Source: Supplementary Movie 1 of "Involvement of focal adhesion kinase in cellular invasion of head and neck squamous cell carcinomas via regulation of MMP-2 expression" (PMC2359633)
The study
The authors use two cell lines from human head and neck squamous cell carcinoma, SCC40 and SCC38, to ask what focal adhesion kinase (FAK) does in cell behaviour. They interfere with FAK either by stably expressing FRNK, its C-terminal non-kinase part used as a dominant-negative inhibitor, or by siRNA against FAK. Controls carry the empty pWZL vector or control siRNA.

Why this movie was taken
It appears to belong to the random motility assay, in which cells are plated sparsely, with serum, on fibronectin, collagen or matrigel and single cells are tracked. The caption does not give the cell line, the substrate or the condition (pWZL, FRNK, control siRNA or FAK siRNA), so these are unsure. It is a single field of unlabelled cells in greyscale transmitted light, apparently phase contrast, with no fluorescent marker. The methods give a x20 objective and one image every 15 min for 12 h; the file's frame count does not clearly match this. No clock or scale bar is printed.

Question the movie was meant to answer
How do individual cells move and change shape over time on the substrate in this condition?

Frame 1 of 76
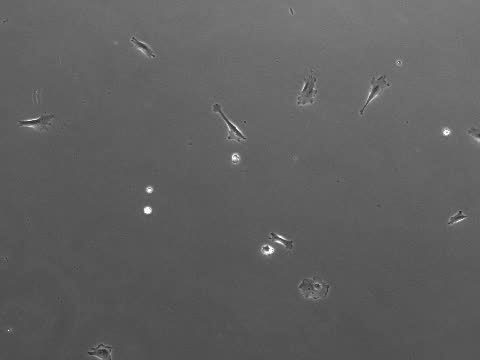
These squamous carcinoma cells have attached to the substrate and mostly sit alone, so each must generate its own front and rear without pulling on neighbours. In such cells, actin polymerisation pushes out a lamellipodium, integrins grip the matrix beneath it, and actomyosin contraction draws the body forward while old adhesions at the rear let go. Work in other adherent cells places FAK at these integrin sites, where with Src it promotes adhesion turnover and tunes Rac and Rho. Losing FAK activity often leaves adhesions too stable, slowing front extension and tail release. The movie tests how well this cycle runs, although whether FAK is inhibited here is unknown.

Many cells are already spread and elongated. One near the centre joins a broad, ruffled end to a long stalk with a knobbed tip, and another at upper right tapers from a wide fan to a thin tail, which suggests a front and an anchored rear, though one frame cannot prove direction. A flat cell low in the field spreads all round its nucleus, with no dominant front. The small, rounded, phase-bright bodies have little contact with the substrate; they are probably unspread, dying or, for the larger ones, possibly dividing cells.

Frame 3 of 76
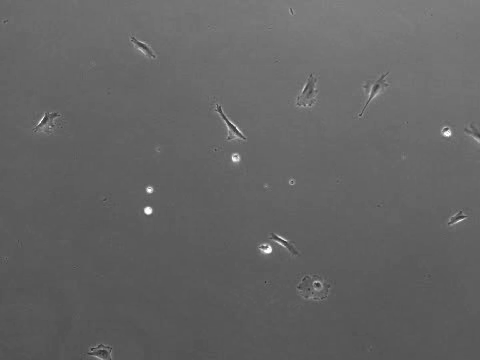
The cells are running the protrusion and release halves of the migration cycle out of step with each other, so shapes change more than positions. The cell at far left has let go of its long, thin end, which recoiled toward the body while the opposite edge moved slightly forward. Actomyosin tension probably outpulled the adhesions there, making that end the rear.

The upper-right cell shows protrusion without release: its fan has sent out a pointed extension, but the thin tail still holds. The small cell low in the centre has also lengthened, pushing one end outward while the other stays put. In the central stalked cell, the knobbed tip has shrunk to a narrow fork, yet the broad end has barely advanced, so tip retraction has not become net movement.

The flat cell remains spread all round, without a front. The phase-bright neighbour of the lengthening cell has gained a darker, pointed side, perhaps beginning to spread. FAK status remains unresolved.

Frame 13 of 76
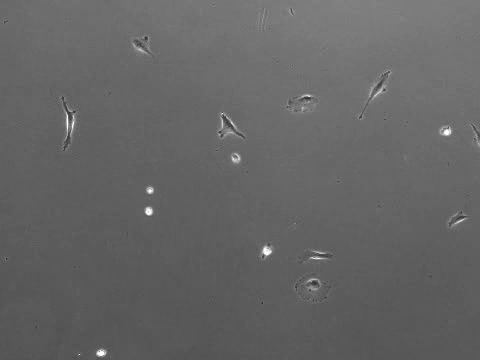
Several cells now complete the cycle and gain ground, while others only remodel. The small cell low in the centre shows it best: the end that had pushed outward bent to a new heading, the opposite end let go and bunched up phase-bright, and the shortened cell then stretched out again about a body length away. Tail release probably freed stored tension for this step. The far-left cell travelled toward its broad edge, confirming its rear, then drew out into a spindle across its path. The cell left of the upper-right one lost its pointed tail late and quickly, leaving a flat oval.

The central cell shortened its stalk and grew a side protrusion, giving three competing arms and little displacement. The upper-right cell lost its fan while its tail held, and the flat cell stayed put.

The cell at the lower edge collapsed from a spread shape to a lumpy bright ball within one picture (by frame 9), then shrank to about 60% of that area by frame 13 with no furrow. A rough surface and shrinkage fit detachment or death better than mitotic rounding. The phase-bright neighbour has put out two short dark processes at opposite ends that persist from frame 11 to 13, so it is probably beginning to spread along one axis.

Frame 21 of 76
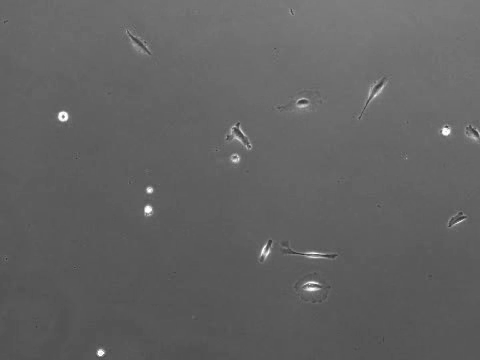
Tail release is again the fast, switch-like step of the cycle. The central cell drew in its side arm and stretched into a spindle while its upper end held, then dropped that end abruptly, shortened toward its opposite end and put out a new side arm. Adhesions there probably resisted rising actomyosin tension until they failed together.

The far-left cell also withdrew its thinning lower tail, then suddenly rounded into a smooth, phase-bright sphere. That suggests mitotic rounding, when adhesions disassemble and the cortex stiffens, though detachment remains possible. The lower-edge cell, by contrast, has shrunk to about half the area it had on rounding and has not cleaved, so mitosis is unlikely there.

The small cell near the flat cell nearly doubled in length by extending at both ends and now widens one tip into a fan. Its phase-bright neighbour has drawn out its two opposed processes into a short spindle, so it is now attached and spreading along one axis. The oval cell has re-spread with a new point, whereas the flat cell thickened centrally without moving and the upper-right tail still holds.

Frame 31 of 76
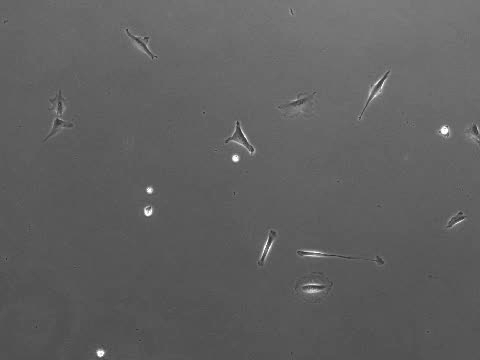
The far-left cell has divided, which settles its rounding as mitotic. The sphere lengthened, pinched into two lobes by frame 26, and the daughters flattened and sent out processes within a few frames, so they rebuilt adhesions quickly. Anaphase elongation and a contractile actomyosin ring would produce this sequence. The daughters have spread mainly in opposite directions but still touch. The lower-edge cell has stayed round for longer without cleaving, so it is probably detached or dying.

The small cell near the flat cell reversed polarity. Its fan forked and reached the tip of the neighbouring spindle, then withdrew, while its opposite end grew into a long, thin process with a knobbed tip. Contact inhibition of locomotion could explain this, though spontaneous reversal is possible. The spindle itself lengthened.

Elsewhere, adhesion seems to limit displacement: the central cell settled into a taut tripod with concave edges, the upper-right cell stretched away from its still-held tail, and the flat cell stayed put.

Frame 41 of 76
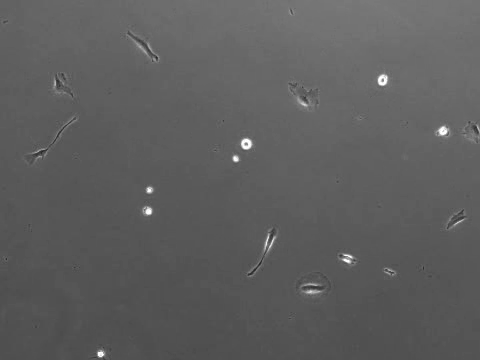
Two long-anchored cells have pulled in their broad attachments and rounded up. The central cell withdrew its side arm into a spindle, then rounded between frames 36 and 38. The upper-right cell bunched toward its upper end, re-extended, thinned its tail and became a similar sphere by frame 41. Its release was incomplete: the tail tip stayed where it had been anchored, and a fine thread still ran toward it from the body at frame 40 and faintly from the sphere at 41. This is probably a retraction fibre; in other cultured cells such fibres tether mitotic cells to their old adhesion sites (PMC7614879). The far-left cell's earlier division makes mitotic rounding likely, though neither sphere has cleaved.

The small cell near the flat cell shows how over-stretching can fail. Its long process narrowed near the tip, then its opposite end recoiled toward the process and the body became compact. The tip stayed behind with no visible link, probably because its adhesions outlasted the thinned process, though a fine thread could remain.

The daughters have separated. The lower one spreads a fan away from its sister while its rear holds, drawing out a long tail. The neighbouring spindle lengthened at its lower end, and the oval cell withdrew a brief arm and became a ragged fan. The flat cell still has no front.

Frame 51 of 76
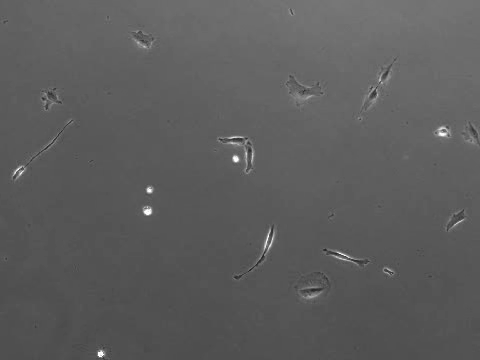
Both spheres were mitotic, confirming the earlier inference. The central one had furrowed deeply by frame 43 and the upper-right one by frame 46, each three pictures after rounding, or about 45 min if pictures were taken every 15 min, since many file frames are repeats. Their daughters flattened and elongated within one or two further pictures, so integrin adhesion returns quickly after the furrow forms. The upper-right pair stretches apart along its mother's old long axis, joined by a thin strand, probably an intercellular bridge. The lower sister spreads back to the tail tip her mother left behind; in other cultured cells, daughters re-spread along retraction fibres into the mother's footprint (PMC7614879). The central pair lies at a right angle, still touching, so whether cleavage is complete there cannot be judged.

The lower far-left daughter shows adhesion failing at the wrong end. Its body advanced beyond the field while its tail grew extremely thin, yet the tail tip held. By frame 51 the front had let go and the body recoiled, compact and phase-bright, so tail tension probably exceeded front grip.

The small cell near the flat cell re-extended at both ends, and its abandoned tip stayed put, which supports severing. The oval cell spread into arms around a concave edge, and the upper-left spindle pushed out a side fan, then withdrew its ends. The flat cell is still frontless.

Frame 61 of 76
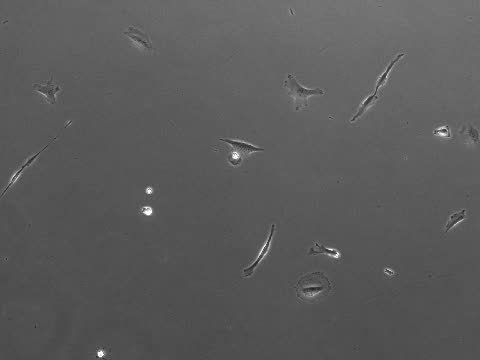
The central daughters have come back together, so their division may not have finished. The lower one swung up beside its sister by frame 54, and from frame 56 they share one outline that spreads into a triangle and reaches the phase-bright sphere. By frame 61 a thin lamella curves around the sphere's far side, while the sphere itself has not moved since the movie began. Either the furrow regressed, leaving a binucleate cell, or the sisters overlap closely; without visible nuclei I cannot tell. The upper-right sisters instead pull further apart along their line, still joined by a narrow strand.

The far-left daughter regained front grip and advanced past the field edge. Its tail thinned until, by frame 61, the tip was almost isolated, probably tearing again where adhesion outlasts the process.

The small cell near the flat cell fanned at its left end while its right end narrowed, then released that end between frames 59 and 61, recoiling into a short, phase-bright body. The neighbouring spindle drew in and broadened its lower end, the oval cell grew a third arm, and the flat cell stayed put.

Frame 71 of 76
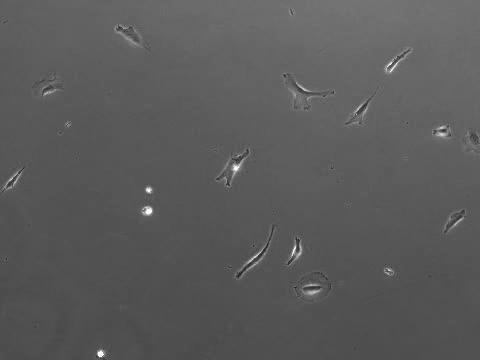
The upper-right sisters have finally separated: their strand held through frame 68, then was gone by 69 as both bodies shortened, about 3.5 h after furrowing if pictures were taken every 15 min. The lower sister now spreads a fan away from her twin and trails a thin tail toward her. Opposing traction may have ruptured the bridge, as reported in human fibroblasts (PMC5823655), or ESCRT proteins may have cut it. In HeLa cells, pulling on the bridge delays that cut (PMC9730121). The movie cannot tell these apart.

The central sisters collapsed around the phase-bright sphere by frame 62, then re-spread, first at the lower end by frame 65 and at both ends by 67, without cleaving. Moving as one unit favours a fused or binucleate cell, though close overlap remains possible. The sphere, stationary until then, has shifted along with the cell and now sits mid-body, perhaps engulfed or merely carried on top.

The far-left daughter's tail gave way by frame 64; the body recoiled while the tip stayed behind, supporting tearing.

The small cell turned productively: its leading end split into two arms, its rear withdrew, and the arms became the poles of a spindle across its old axis. The oval cell lengthened one arm, while the flat cell stayed put.

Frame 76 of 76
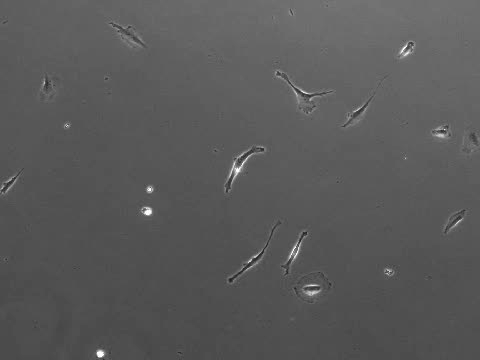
The cells end the movie still exchanging broad, multi-armed shapes for stretched spindles, with little coordinated travel. The central unit withdrew its extra lower arm by frame 73, then extended and bent its upper end to a new heading by frame 75. Both ends work as one cell, which again favours failed cytokinesis, although without visible nuclei overlap is not excluded. The sphere still rides mid-body.

The upper-right sisters continue apart. The upper one drew in the end facing her twin and became compact and phase-bright; the lower one folded her forked fan to a single point while her thin tail lengthened, so her front is unstable.

The small cell and its spindle neighbour each lengthened at both ends, a bipolar stretch that gains little ground. The oval cell's arms thinned around a narrowed lobe.

The flat cell never formed a front, and the lower-edge sphere never cleaved, supporting detachment or death. Adhesion turnover is active but uneven; without a matched control, FAK status cannot be inferred.

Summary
These carcinoma cells move by pushing out protrusions, gripping the substrate, probably through integrins, contracting, and releasing the rear. Extension was usually gradual and release abrupt, which suggests that tension built up until adhesions gave way. Between frames 1 and 13, the far-left cell and the small cell near the flat cell completed this cycle and gained about a body length each. The central and upper-right cells mostly remodelled around held ends until they rounded by frames 38 and 41; the upper-right one left its tail tip behind on a fine thread.

Division interrupted migration in three cells. The far-left cell rounded by frame 21 and cleaved around frame 25; the central one furrowed by frame 43 and the upper-right one by frame 46. Each furrowed three pictures after rounding, about 45 min, and the daughters re-spread within one or two more. The lower upper-right sister spread back to her mother's old tail tip. The upper-right sisters parted at frame 69, while the central pair merged into one outline from frame 56. Two over-stretched cells apparently left tips behind, by frames 41 and 64. The lower-edge cell collapsed by frame 9, shrank and never cleaved, so it probably detached or died. Many file frames repeat the picture before them; the 47 distinct pictures roughly fit the stated 15 min over 12 h, so times in minutes are estimates.

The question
The movie answers this partly. Most cells changed shape far more than they travelled: they alternated between spindles, fans and multi-armed forms, often extended at both ends, and reversed or turned rather than holding one front. Frames 1–13 show real steps forward; frames 21–41 show reversal and failed stretching in the small cell; frames 61–76 show it turning. The small cell moved about two body lengths out by frame 41 but had retraced most of that by frame 73. The far-left lineage had the largest net displacement, roughly two body lengths toward and past the field edge, while most other cells ended within about one body length of where they began. The flat cell's thick body shifted within a margin that hardly moved, so it never migrated. Adhesions appeared to turn over, but unevenly between cells and between ends of one cell. The condition, substrate and matched control are unknown, and the companion movies carry no labels either, so the movie alone cannot show what FAK does here.

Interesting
1. The central sisters seem to rejoin after furrowing (frames 43–76), whereas the upper-right sisters pull apart along one line and separate. One hypothesis is that opposed traction helps separation: stretching can rupture the bridge in human fibroblasts, where furrow-regressed binucleate cells move as one unit (PMC5823655), but bridge tension delays abscission in HeLa cells (PMC9730121). Integrin signalling through FAK is also reported to recruit the ESCRT machinery for abscission (PMC5823655), so FAK loss could matter here. Confidence is moderate for fusion and low for the cause. Test with H2B and membrane markers in control and FAK-depleted cells, comparing soft and stiff substrates.

2. Tips left by frames 41 and 64 had not moved by frame 76, so adhesion may outlast the process holding it. Confidence is fairly high that material stayed behind, moderate that it tore off. Image membrane and paxillin reporters with traction forces, and ask whether FAK loss makes tearing more frequent.

3. The phase-bright sphere beside the central cell stayed in place until a lamella wrapped it (frame 61), then shifted along with the cell within its outline (frames 62–76). This could be engulfment of a dying cell, or the sphere may simply ride on top. Confidence is low. Test with confocal z-stacks, a death dye and a pH-sensitive label on the sphere.

